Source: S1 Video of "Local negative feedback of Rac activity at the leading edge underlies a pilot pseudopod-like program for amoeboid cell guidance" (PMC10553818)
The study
The authors use light to control PI3K, the enzyme that makes the lipid PIP3, in neutrophil-like human HL-60 cells, and study how cells process these signals and choose a direction. In their opto-PI3K (iLID) system, 470 nm light brings a PI3K-binding domain, and with it the cell's own PI3K, to the plasma membrane.

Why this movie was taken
It is part of the basic test of the optogenetic tool in stationary cells. One HL-60 cell, treated with 10 μM latrunculin to block actin polymerization, is filmed by TIRF microscopy, which images the cell surface next to the coverglass. Left panel: PHAkt-Halo (JF646), a PIP3 reporter. Right panel: Pak-PBD-mCherry, a reporter mainly of active Rac. Both panels show the same cell, in greyscale that appears inverted (darker = more signal). Red dashed line: cell outline. Blue outlines, when present: regions lit with blue light. The printed clock runs from -59 s to 240 s over 130 frames, about 2.3 s apart on average. Scale bar 20 μm.

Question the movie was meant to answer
Does either reporter's signal change when part of the cell is lit with blue light, and if so, where, when and for how long?

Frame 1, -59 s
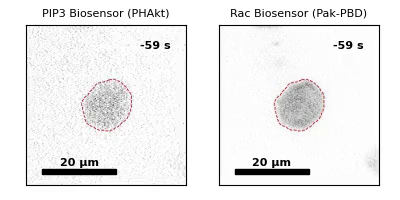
This neutrophil-like HL-60 cell steers by making PIP3 at its plasma membrane: PI3K phosphorylates PIP2, and PIP3 helps recruit and activate GEFs that load Rac with GTP. Active Rac normally drives branched actin assembly at a leading edge, and actin in turn feeds back on PI3K and Rac. Latrunculin blocks actin polymerization, so the cell should be unable to protrude or crawl, and it fits that the footprint is compact and nearly round, about 13 µm across, without a lamellipod. What remains to test is the upstream part: whether bringing the cell's own PI3K to one patch of membrane with light raises PIP3, and then active Rac, there.

No lit region is marked yet, so this is the resting state. PHAkt is spread weakly and grainily over the footprint with no clear patch, which suggests low, unpolarized PIP3; part of that signal is probably unbound reporter in the cytosol just above the membrane. Pak-PBD is also broadly distributed, slightly stronger near one edge and in a small area opposite. That could be modest basal Rac activity, or uneven membrane contact with the glass, and a single frame cannot separate them. Neither reporter shows an established front.

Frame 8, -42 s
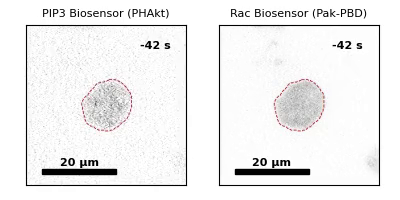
The cell stays at rest, with no sustained change in either reporter over these 17 s and still no lit region. PHAkt remains weak and grainy, and none of its darker specks persists or grows into a patch, so there is no sign of spontaneous PIP3 build-up. The footprint keeps its outline, as expected if latrunculin has removed the actin needed to protrude or ruffle.

Pak-PBD rises and falls slightly across the whole footprint from one frame to the next and is paler at -42 s than at -45 s. A drop that fast and uniform is more likely a fluctuation in imaging than Rac switching off everywhere. The stronger Pak-PBD near one edge that I noted at -59 s has largely gone by -56 s and reappears only faintly, so it should not be read as a stable zone of Rac activity. This flicker sets the baseline: a light response should be local, and last longer than a frame or two.

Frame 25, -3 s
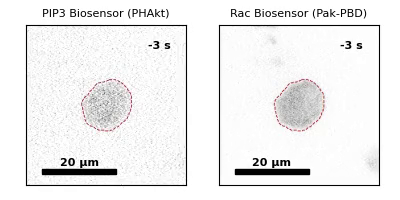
The cell stays at rest until just before the clock's zero, and still no lit region is marked. PHAkt keeps the same weak, grainy spread, and its denser spots move about between frames without building into a patch. Pak-PBD's slight unevenness also shifts: at -3 s it is a little paler along one side of the cell, but this is no larger than the earlier flicker.

Steady, unpolarized reporters suggest that PIP3 production is roughly balanced by its removal, probably by phosphatases such as PTEN and SHIP1, and Rac loading by GTP hydrolysis. Earlier work in HL-60 cells found that blocking actin weakens PIP3 build-up and polarity, so lost actin feedback may help keep this cell quiet, though no untreated cell is shown here for comparison. Both reporters still fill the same footprint, with no protrusion or retraction. With nearly a minute of stable baseline, a lasting local rise under blue light would be hard to put down to spontaneous polarization.

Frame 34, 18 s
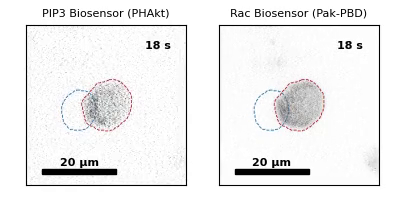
The cell has begun to make PIP3 where blue light reaches it. The lit region appears by 1 s and overlaps only one edge of the cell. PHAkt there stays close to baseline through 6 s, is slightly raised at 11 and 15 s, and forms a distinct band by 18 s. iLID typically recruits its partner within seconds, so the delay probably reflects PI3K converting enough PIP2 to outpace the phosphatases. A direct effect of blue light on the image should have appeared at once.

The PHAkt band is densest near the inner limit of the lit area and reaches slightly beyond it, perhaps through PIP3 diffusion or stray light. Pak-PBD is also raised along the lit edge at 18 s, suggesting local Rac activation without actin polymerization, but only this frame clearly exceeds its flicker, so persistence and any lag behind PIP3 remain unsettled. Elsewhere neither reporter rises clearly, and no protrusion forms.

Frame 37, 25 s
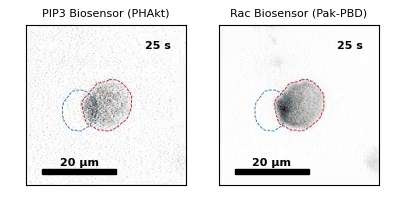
The lit edge of the cell is now clearly activating Rac, which settles the persistence I left open at 18 s. Pak-PBD there builds up in each frame from 18 to 25 s, ending as a dense patch in the lit overlap, well above the earlier flicker. PHAkt stays raised in the same place but gains little after 20 s, so PIP3 production and removal may be nearing balance while Rac-GTP still accumulates. That order fits PIP3 recruiting and activating Rac GEFs, in neutrophils probably P-Rex1 or DOCK2, although PHAkt's graininess makes the lag uncertain.

Pak-PBD grades off into the neighbouring unlit membrane, and the far side shows no rise. Spreading PIP3, diffusing Rac-GTP or stray light could each produce that gradient. Closer contact with the glass should raise both reporters together, so it explains this poorly. The outline stays put: with latrunculin present, the cell turns on Rac without visibly protruding, so this step does not seem to need new actin assembly.

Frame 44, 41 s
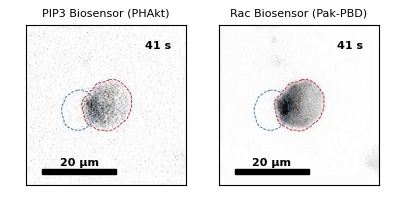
The cell is now holding a local zone of active Rac while the light stays on, and its rise is slowing. Pak-PBD in the lit overlap deepens until about 34 s, then changes little through 41 s, so Rac loading by GEFs and GTP hydrolysis may be approaching balance, although reporter supply or display saturation could also cap the signal. PHAkt dips at 27 s, within its noise, but is denser at 36 and 41 s than at 25 s. My suggestion that PIP3 was nearing balance by 25 s was therefore premature.

Both reporters now spread further past the lit boundary. Pak-PBD fades gradually toward mid-cell, while the far side stays near its earlier level. Slow widening fits PIP3 or Rac-GTP diffusing in the membrane until phosphatases or GAPs remove them, though stray light could contribute. The outline still does not advance, so the cell sustains this polarized signal without visible protrusion.

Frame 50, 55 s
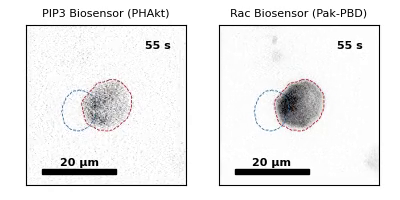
The cell is now spreading Rac activation away from the lit edge, while the zone itself stops intensifying. Pak-PBD rises over mid-cell and, by 50 to 55 s, also on the far side, which had stayed near baseline. This makes the gradient shallower. The densest Pak-PBD softens slightly at the outer rim and now straddles the inner limit of the light, which is still on. The plateau I suggested at 41 s therefore applied at most to the lit edge, not to the whole cell.

PHAkt stays enriched on the lit side but becomes more diffuse, with no clear far-side rise. Lipids and lipid-anchored proteins typically diffuse several micrometres in tens of seconds, so spreading PIP3 or Rac-GTP could explain this; stray light remains possible. The softer peak might reflect diffusion, limited reporter or the start of local inhibition, and this interval cannot separate them. The footprint still does not advance, so this spread occurs without visible protrusion.

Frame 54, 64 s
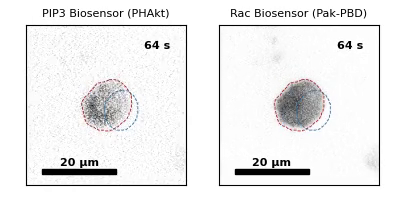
The cell is now losing its zone of high Rac activity, and the loss begins before the light moves. Pak-PBD at the first lit edge weakens at 57 and 60 s, while that edge is still marked as lit. By 64 s only a shallow gradient remains. The softening at 55 s therefore looks like the start of a real decline. PHAkt stays enriched on that side, so loss of PIP3 does not readily explain the drop. Local GAP activity or reduced GEF output could be shutting Rac down downstream of PIP3. Diffusion may contribute, but the far side shows no matching gain; bleaching or limited reporter also remains possible.

At 62 s the light jumps to the opposite side. Neither reporter clearly rises there by 64 s, which is unsurprising given the delay of more than 10 s at the first site. PIP3 on the old side should outlast the switch briefly, since iLID typically takes tens of seconds to release its partner and phosphatases must then remove the lipid.

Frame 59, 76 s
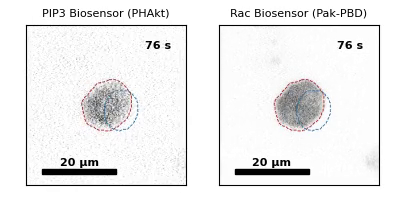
The cell is now losing its original PIP3 polarity because PI3K has started work at the new site while the old site still holds PIP3. PHAkt stays high near the formerly lit edge through 71 s, about 9 s after the light moved, then gives back about a quarter of its gain by 73 to 76 s. The newly lit membrane begins to gain PHAkt by about 69 s and matches the old edge by 76 s. The cell-wide signal rises too, so this is mainly new synthesis, not old PIP3 spreading. Persistence at the old edge fits slow release of PI3K: in HeLa cells iLID reverts with a half-time of about 20 s (PMC10393062), and phosphatases must then remove the lipid.

Pak-PBD fades further at the old edge and its gradient is nearly flat by 76 s, but at about twice the resting level over the whole footprint. Rac has therefore lost its polarity without returning to rest. It fell at the old edge while most of the PIP3 there remained, which supports Rac being turned down downstream of PIP3. No Rac rise is yet clear at the new site.

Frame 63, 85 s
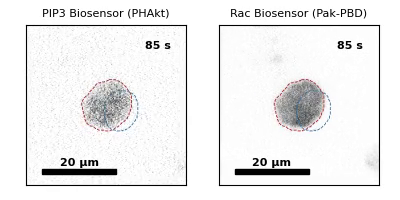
The cell is now reversing its polarity, PIP3 first and Rac after it. PHAkt at the old edge has fallen by about half of its gain by 80 to 85 s, while the newly lit membrane keeps gaining and is the denser side by 85 s. A rise there during a fall on the old side shows new PIP3 synthesis under the light, with phosphatases and diffusion clearing the old store as PI3K leaves it.

Pak-PBD is palest in the newly lit membrane at 76 s, evens out by about 80 s, and by 83 to 85 s is denser there than on the formerly lit side, which keeps fading. The rise is strongest near one end of the overlap. It becomes clear about 20 s after the light moved, some 10 s after PHAkt began to rise in the same place, so PIP3 again leads Rac as expected if it recruits the GEFs.

The renewed Pak-PBD rise means bleaching cannot be the whole reason for the earlier fading, and that Rac activation is not blocked cell-wide. Any inhibition left from the first stimulus may therefore be local or already relaxing. The footprint still does not advance.

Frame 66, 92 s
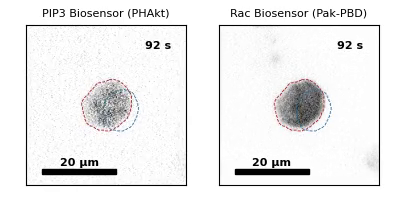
The cell has now established a second zone of active Rac, on the newly lit side, confirming the reversal that was just starting at 85 s. Pak-PBD deepens in each frame; it is strongest at one end of the overlap at 87 s and fills most of it by 90 to 92 s. About 25 to 30 s after the light moved, this resembles the time course at the first site, so the earlier stimulus has not visibly slowed the response here. Any inhibition it left is therefore probably local or has relaxed.

PIP3 drives this zone strongly: PHAkt in the lit membrane now averages about as high as at the first site, while the old edge has fallen most of the way to rest. It is grainy and forms no sharp patch, probably because the light now covers about 40% of the footprint, compared with less than 20% before, so PIP3 is made over a broad area reaching to mid-cell. Pak-PBD also darkens over the unlit membrane next to the light, consistent with spreading PIP3 or Rac-GTP, or with stray light. The old edge shows no gain and still does not protrude.

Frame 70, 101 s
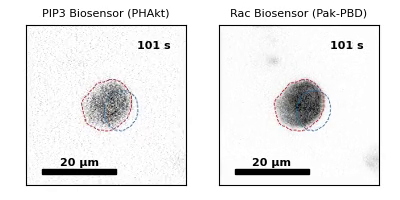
The cell is now strengthening its new Rac zone while PIP3 beneath it reaches its fullest polarity. PHAkt rises further in the lit membrane until about 96 to 101 s, to roughly three times its resting signal, and the old edge stays sparse and steady. Pak-PBD dips slightly across the footprint at 94 s, within its usual flicker, then deepens in the lit overlap from 97 to 101 s. PIP3 and Rac are thus polarized the same way, with PIP3 again leading, which makes PIP3 a convincing driver of Rac here.

Dense Pak-PBD also extends past the lit boundary toward mid-cell and toward the neighbouring edge, but the formerly lit edge remains pale. As at the first site about 40 s into stimulation, spreading PIP3 or Rac-GTP, removed by phosphatases or GAPs on the way, could produce this gradient; stray light remains possible. Some inhibition left at the old edge might also help keep it low, but simple distance from the light would suffice. The footprint still does not advance.

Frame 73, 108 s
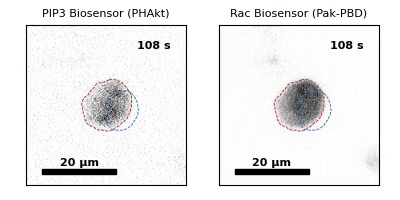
The cell's second Rac zone has stopped intensifying and begins to weaken, although the light is still on. Pak-PBD is densest throughout the lit overlap at 101 s. By 104 to 106 s its peak straddles the inner light boundary and the lit interior is slightly paler, and at 108 s the signal there is weaker again, while the unlit membrane beside one end of the light is still gaining. PHAkt in the lit membrane holds its peak level, so PIP3 loss does not account for the change.

The Rac peak comes about 40 s after the light moved, close to the first site, where the lit edge peaked about 34 s after light onset and then eased. A repeat at a fresh site makes slow, local inhibition of Rac downstream of PIP3 more plausible, perhaps through GAP recruitment or reduced GEF output, and seemingly without needing new actin. Outward diffusion or limited reporter could also blunt the peak, and part of the 108 s drop is shared by the whole footprint, so how far the decline will go is open. The formerly lit edge remains low and the footprint does not advance.

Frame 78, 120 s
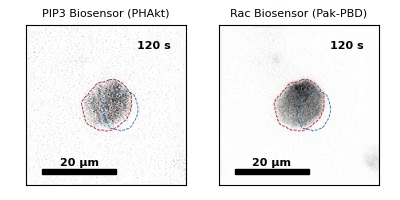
The cell is now turning Rac down inside the lit overlap while still raising it in the unlit membrane beside it. Pak-PBD in the overlap does not regain its 101 s peak: it holds near its 108 s level through 115 s and falls again by 117 to 120 s. Over the same time it grows at the cell edge just beyond one end of the light, which becomes the densest place by 115 to 120 s.

Simple diffusion from a lit source should flatten the peak rather than move it outside, and cell-wide bleaching or reporter shortage should not spare the neighbouring membrane. Local inhibition of Rac that builds up where stimulation has lasted longest therefore gains support, probably through GAPs or reduced GEF output. PHAkt also gains toward that end by 120 s, so spreading PIP3 probably feeds Rac there, though closer contact with the glass could contribute. PHAkt in the overlap stays higher still, so less PIP3 is accompanied by more active Rac outside the light than inside it. The footprint does not change, so this relocation involves no visible protrusion.

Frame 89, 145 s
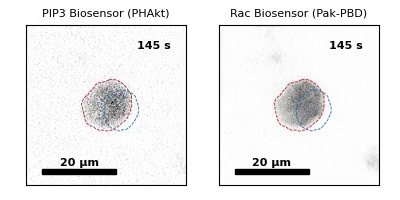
The cell is now settling into partial adaptation: Rac falls well below its peak but stays raised where PIP3 is held by the light. The Pak-PBD patch just beyond the light persists at 124 s, then loses about half of its excess by 129 to 131 s. In the lit overlap Pak-PBD dips by 129 s, recovers slightly from 133 to 140 s, and at 145 s is still about twice its resting level. The formerly lit side has returned close to rest, so a clear Rac polarity toward the light remains, without a sharp patch.

PHAkt stays near its peak in the lit overlap through 145 s, more than 80 s after the light moved, so loss of PIP3 does not explain the Rac decline. Rac output adapts despite continued stimulation, perhaps through GAPs or reduced GEF output, and the remaining level suggests a new balance between PIP3-driven loading and stronger inactivation. Inhibition may also have spread into the neighbouring membrane, but PHAkt is less dense there than at 120 s, so falling PIP3 could explain the loss of that patch. The footprint does not change, so visible retraction is not responsible.

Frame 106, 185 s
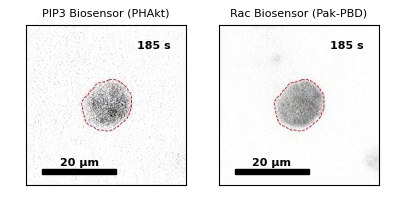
The cell spends this interval in a partly adapted state: PIP3 stays strongly polarized toward the light, and Rac holds a lower plateau on the same side until the light goes off. PHAkt in the lit overlap remains near its peak through 175 s, nearly two minutes after the light moved there; it dips at 178 and 180 s but recovers by 182 to 185 s, so this is noise or a brief fluctuation. Pak-PBD keeps about twice its resting level in the lit membrane and stays near rest on the opposite side. It never rebuilds its earlier peak. Continued PI3K input thus seems to meet lasting but incomplete inhibition of Rac, through GAPs or reduced GEF output.

The light is last marked at 180 s and is gone by 182 s. At 185 s both reporters still favour the formerly lit side, Pak-PBD less sharply than PHAkt. That is expected so soon after light-off, because PI3K must leave the membrane and phosphatases must clear the PIP3 before Rac loses its input. The footprint does not change, so the cell has adapted without visible protrusion or retraction.

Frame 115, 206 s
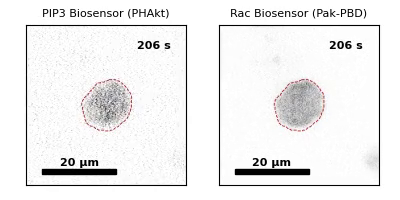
The cell is now shutting the pathway down in the dark, with PIP3 and Rac falling together. PHAkt on the formerly lit side stays high until about 189 s, drifts down through 199 s, and has lost about half of its excess by 203 to 206 s, a little over 20 s after the light was last marked. Its bias is weaker but not gone. PIP3 synthesis probably stops gradually as iLID releases its partner and PI3K leaves the membrane, while phosphatases and diffusion remove what remains. At the first site PIP3 also needed about 20 s to fall by half.

Pak-PBD falls in the same place and at much the same pace, slowly until 199 s and steeply from 201 to 206 s, while the formerly unlit edge changes little. The Rac plateau therefore still depended on PIP3: adaptation had lowered Rac output without uncoupling it from its input. With no visible lag between the two reporters, inactivation of Rac, probably by GAPs, must be fast compared with PIP3 removal. The footprint does not change.

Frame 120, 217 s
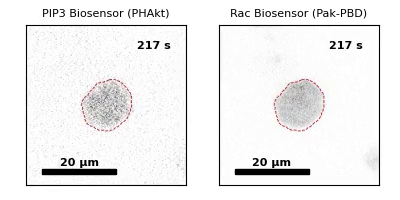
The cell is now returning to an unpolarized, unstimulated state as the last light-made PIP3 is cleared. PHAkt over the formerly lit side keeps falling from 208 to 217 s, and the two sides become nearly even, which fits PI3K having largely left the membrane while phosphatases and diffusion remove the remaining excess.

Pak-PBD completes its decline: it drops over the whole footprint between 206 and 212 s and by 217 s is back at about its level before the first light. Its side-to-side bias is gone by about 212 s. Because the signal returns to its starting level rather than continuing below it, this is best read as Rac-GTP being hydrolysed once its PIP3 input ends; bleaching could account for only a small part. Lingering inhibition might have pushed Rac below rest where it was stimulated, but no dip stands out beyond the slight unevenness already seen before stimulation. The footprint does not change, so polarity has dissipated without visible retraction.

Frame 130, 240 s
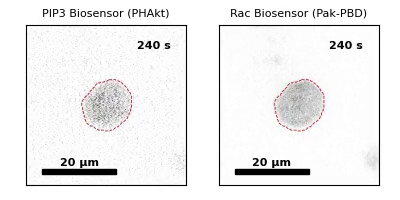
The cell stays at rest, with no light to recruit PI3K and neither reporter rebuilding a lasting zone. PHAkt is grainy and slightly denser toward one edge in some frames, such as 233 s, but no bias lasts, so this is probably noise rather than renewed PIP3 synthesis; its average drifts down toward, but stays slightly above, the level before the first light. Pak-PBD holds the level it reached by 217 s, close to where it began, so Rac has come back to rest and little reporter was lost to bleaching.

Over the whole movie, each lit site gained PIP3 and then active Rac within about 20 s, and the old polarity dissolved over the next 20 to 30 s once the light left. While the light stayed on, PIP3 held near its peak but Rac peaked after 35 to 40 s and then declined, at the second site to a plateau about twice rest that fell with PIP3 in the dark. In this one cell, Rac activation and its decline therefore seem not to require new actin assembly; inhibition downstream of PIP3 is likely, though its agent is not shown. The footprint never advanced.

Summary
PI3K makes PIP3 at the membrane, and PIP3 helps recruit GEFs that activate Rac. Here light brings the cell's own PI3K to one patch, while latrunculin blocks the actin assembly that Rac normally drives and that can feed back on PI3K.

From -59 s to about 0 s the cell rested, with both reporters weak and unpolarized. Light reached one edge by 1 s. PHAkt formed a band there by 18 s. Pak-PBD followed, peaked at about 34 s, spread inward, and weakened from 55 to 60 s under continued light. At 62 s the light jumped to the opposite side. PIP3 rose there from about 69 s and was denser there than on the old side by 85 s; Rac followed from about 80 s and peaked at 101 s. Rac then declined to a plateau about twice rest, while PHAkt stayed near its peak. The light was off by 182 s. Both reporters then fell together, losing half of their excess by about 204 s, and were nearly even by 212–217 s. The cell never visibly protruded.

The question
Yes, both reporters rise where blue light reaches the cell, and the polarity reverses when the light moves. The movie answers this clearly for place and direction in this cell: compare -59 s (even), 41 s (first side), 85–101 s (reversal) and 217–240 s (even again). Responses become clear within about 20 s of each light onset, PIP3 ahead of Rac by several seconds.

For duration, PIP3 lasts as long as the light, almost two minutes at the second site, and takes about 20 s to fall by half afterwards. Rac peaks 35–40 s after light onset and declines while the light stays on, but at the second site it remains above rest until PIP3 is lost. PHAkt is noisy, so single-frame changes are uncertain, and there is no cell without recruitable PI3K for comparison.

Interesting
1. Rac weakens at both sites while the light stays on and PIP3 remains high, yet at the second site its plateau still falls with PIP3 when the light ends. This suggests partial inhibition downstream of PIP3, perhaps through GAPs or reduced GEF output. I am confident of the decline, less of its cause. Pak-PBD ends near its starting level, so bleaching explains little; limited reporter remains possible. A later modelling study also needed a Rac inhibitor to fit such data, and its identity is unknown (PMC12874148). Test: quantify many cells, use a Rac FRET sensor and deplete candidate GAPs.

2. The second site responds about as fast as the first, even though the first zone has just declined, so inhibition may be local. Confidence is moderate: the lit overlaps differ in area (about 18% and 39% of the footprint), and the first site is not restimulated here. In the study's S5 Video, another latrunculin-treated cell lit locally and then all over responds more weakly at the previously lit patch, which supports locality. Test: with equal areas, restimulate the same or the opposite edge after varied dark gaps.

3. At 115–124 s the densest Pak-PBD lies just outside the light, although PHAkt is higher inside. Local inhibition could leave the neighbouring membrane, stimulated later by spreading PIP3, as the most active. Confidence is low: it is brief, occurs once, and PHAkt also rises there. Test: measure reporter ratios against a membrane marker, with longer stimulation and mapped stray light.

